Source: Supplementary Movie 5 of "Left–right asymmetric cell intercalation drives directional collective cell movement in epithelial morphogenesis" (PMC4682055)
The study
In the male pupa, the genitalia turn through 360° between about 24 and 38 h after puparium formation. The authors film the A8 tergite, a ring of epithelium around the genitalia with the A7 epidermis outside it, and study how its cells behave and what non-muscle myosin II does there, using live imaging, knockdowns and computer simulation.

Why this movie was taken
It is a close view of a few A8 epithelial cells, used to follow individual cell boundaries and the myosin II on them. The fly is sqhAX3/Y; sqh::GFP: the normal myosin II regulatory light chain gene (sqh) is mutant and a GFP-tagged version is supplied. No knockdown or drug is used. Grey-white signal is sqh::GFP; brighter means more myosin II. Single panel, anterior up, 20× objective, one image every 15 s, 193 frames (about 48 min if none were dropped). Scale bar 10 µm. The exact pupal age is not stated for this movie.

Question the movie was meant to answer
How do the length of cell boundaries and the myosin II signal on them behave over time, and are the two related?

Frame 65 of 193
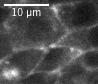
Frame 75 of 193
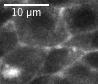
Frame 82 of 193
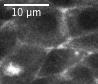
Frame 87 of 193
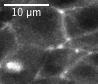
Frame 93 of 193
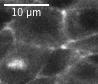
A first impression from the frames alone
The intense Sqh::GFP body crosses a cell boundary, so it may be a separate motile or shed cell under or over the epithelium. Seen: the patch builds between frames 61 and 65. It lies on the posterior side of the left anterior cell's posterior margin until about frame 121 and straddles that margin at 131-143. By 160-171, fainter, it lies over the left anterior cell's territory, ending roughly 10 µm anterior of where it began, while the nearby margin moves slightly the other way. A cortical pulse owned by one cell should not cross that cell's junction. The notes left its origin open and did not use this crossing. Known: hemocytes crawl beneath the pupal epidermis, and dying cells can be extruded and engulfed. Inference: a crawling hemocyte, an extruded cell or an apoptotic body at another depth is more likely than a medial pulse. It could share the field with intercalating cells by chance or be clearing one. The weak link is identity: the patch is very faint around frames 149-160, so the late body could be a different one.

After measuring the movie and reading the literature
Bright blob changes sides of a cell border
In one movie of the epithelium that turns the fly's genitalia, one very bright blob passes from one side of a cell border to the other in the flattened image; it may be a separate cell or debris at another depth, but two successive myosin patches in neighbouring cells have not been ruled out.

Depth and cell identity, on which the interpretation rests, cannot be tested here: there is no z-stack and no second marker. The one test that might separate a moving body from two static myosin patches came out undecided.

During genitalia rotation the A8 epithelium exchanges neighbours while staying continuous. In this Sqh::GFP close-up one very bright oval patch appears within about five frames at the lower left. The first reader proposed that it crosses a cell boundary and so is not one cell's cortical pulse.

The crossing is seen, in projection, for this one patch. At frames 108-118 the posterior margin of the left anterior cell lies at y~45 and the patch at y~57. At 148-156 the margin lies at y~54-57 and the fading patch anterior to it. The patch moves about 7 µm between frames 69 and 158. The right-hand field hardly moves, but a vertex beside the patch moves anteriorly by about 12 px while the patch moves 16, so much of the later motion is shared with local tissue. After frame 158 the track is lost, and the reader's 10 µm path is not established.

The patch pauses at 108-120, dims by more than half, then re-brightens further anterior and pauses again. A handover between medial myosin patches in two neighbours would look like this; medial Sqh pulses are known in pupal epidermis, though faster.

Other movies tilt the balance towards a separate body. Bright bodies that do not match cell outlines occur in 3 of 4 live movies, with cadherin or neuroglian tagged instead of myosin. Only 1 of those 4 (s4, one body) shows a body changing sides of an intact junction, partly by eye. The patch here is also smaller, 2-3 by 3-4.5 µm, than the bodies in s10 and than a typical whole blood cell. Debris or part of a cell is therefore nearly as likely as a haemocyte. A cell being eliminated from the sheet also remains: three junctions end on the patch and later meet at one vertex, although the patch grows before it fades.

The paper shows the body in Fig. 4m without comment; Supplementary Fig. 4 concerns junctions. I put a separate body at 0.55. Its practical value is a caution: the brightest myosin signal in a projection of this field may not belong to the cell it overlies.

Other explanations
1. Two successive medial myosin accumulations, first in the left posterior cell, then in the left anterior cell (0.25). For: near-still centroid at 108-120 and at 130-144, with the shift in a deep dip at ~126; a shoulder at y~47 coexists with the peak at y~57 at 118-124, though it may be the margin; a 3-parameter two-blob mix fits nearly as well as a 7-parameter moving blob at 116-122 and 130-142 (e.g. rms 15.4 vs 16.2 at 118). Against: at 126 the moving blob fits better (11.0 vs 14.2), but with more parameters; steady travel before 108. Pulsing apicomedial Sqh is known in larval epidermal cells (PMC7132776), about every 3 min; the 111 and 138 peaks here are ~7 min apart.
2. A constricting, delaminating epithelial cell within the sheet (0.15). For: three junctions end on the bright polygon at 130-146 and meet at one vertex by 154; shared motion with the neighbouring vertex; the Discussion links apoptosis and apical constriction to A8a. Against: no outline around it before ~120; bright area rises from 246 px (66) to 366 px (138) before it fades.
3. Focus, drift, saturation or splicing (0.05): frame differences have no jump until the last frame; sharpness unrelated.

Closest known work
Nearest opened: PMC7132776 (keyword passages): pulsatile apicomedial actomyosin, also with Sqh::GFP, in pupal abdominal larval epidermal cells before constriction and apoptosis. Same: bright medial Sqh in a pupal epithelium. Differs: within one cell, ~3 min period. Left as new: only that one bright Sqh body in A8 changes sides of a margin in projection.
Not opened, search entries only: PMC3252279 (post-embryonic haemocyte behaviour), PMC3863427 (ecdysone activates haemocyte motility), PMC10560556 (pupal haemocytes). They make a motile haemocyte plausible but were not compared in detail.
PMC4682055 (source, opened) shows the body without comment.

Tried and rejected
Global drift and focus and splicing were rejected, but local tissue drift was not: the neighbouring vertex shares much of the motion. The two-blob test was undecided. Automatic detection in s4 succeeded only at frames 14-18 and 22; in s4 frame 3 and s5 frames 2 and 7 it gave single unlinked hits, not counted. Following one body after frame ~158 failed. The 10 µm path is not accepted as one track. s4 speed is not given: its on-screen clock advances 1 min per frame while the caption says 2 min, and it has no scale bar. Searches for A8 apoptosis imaging did not return the authors' earlier apoptosis paper.

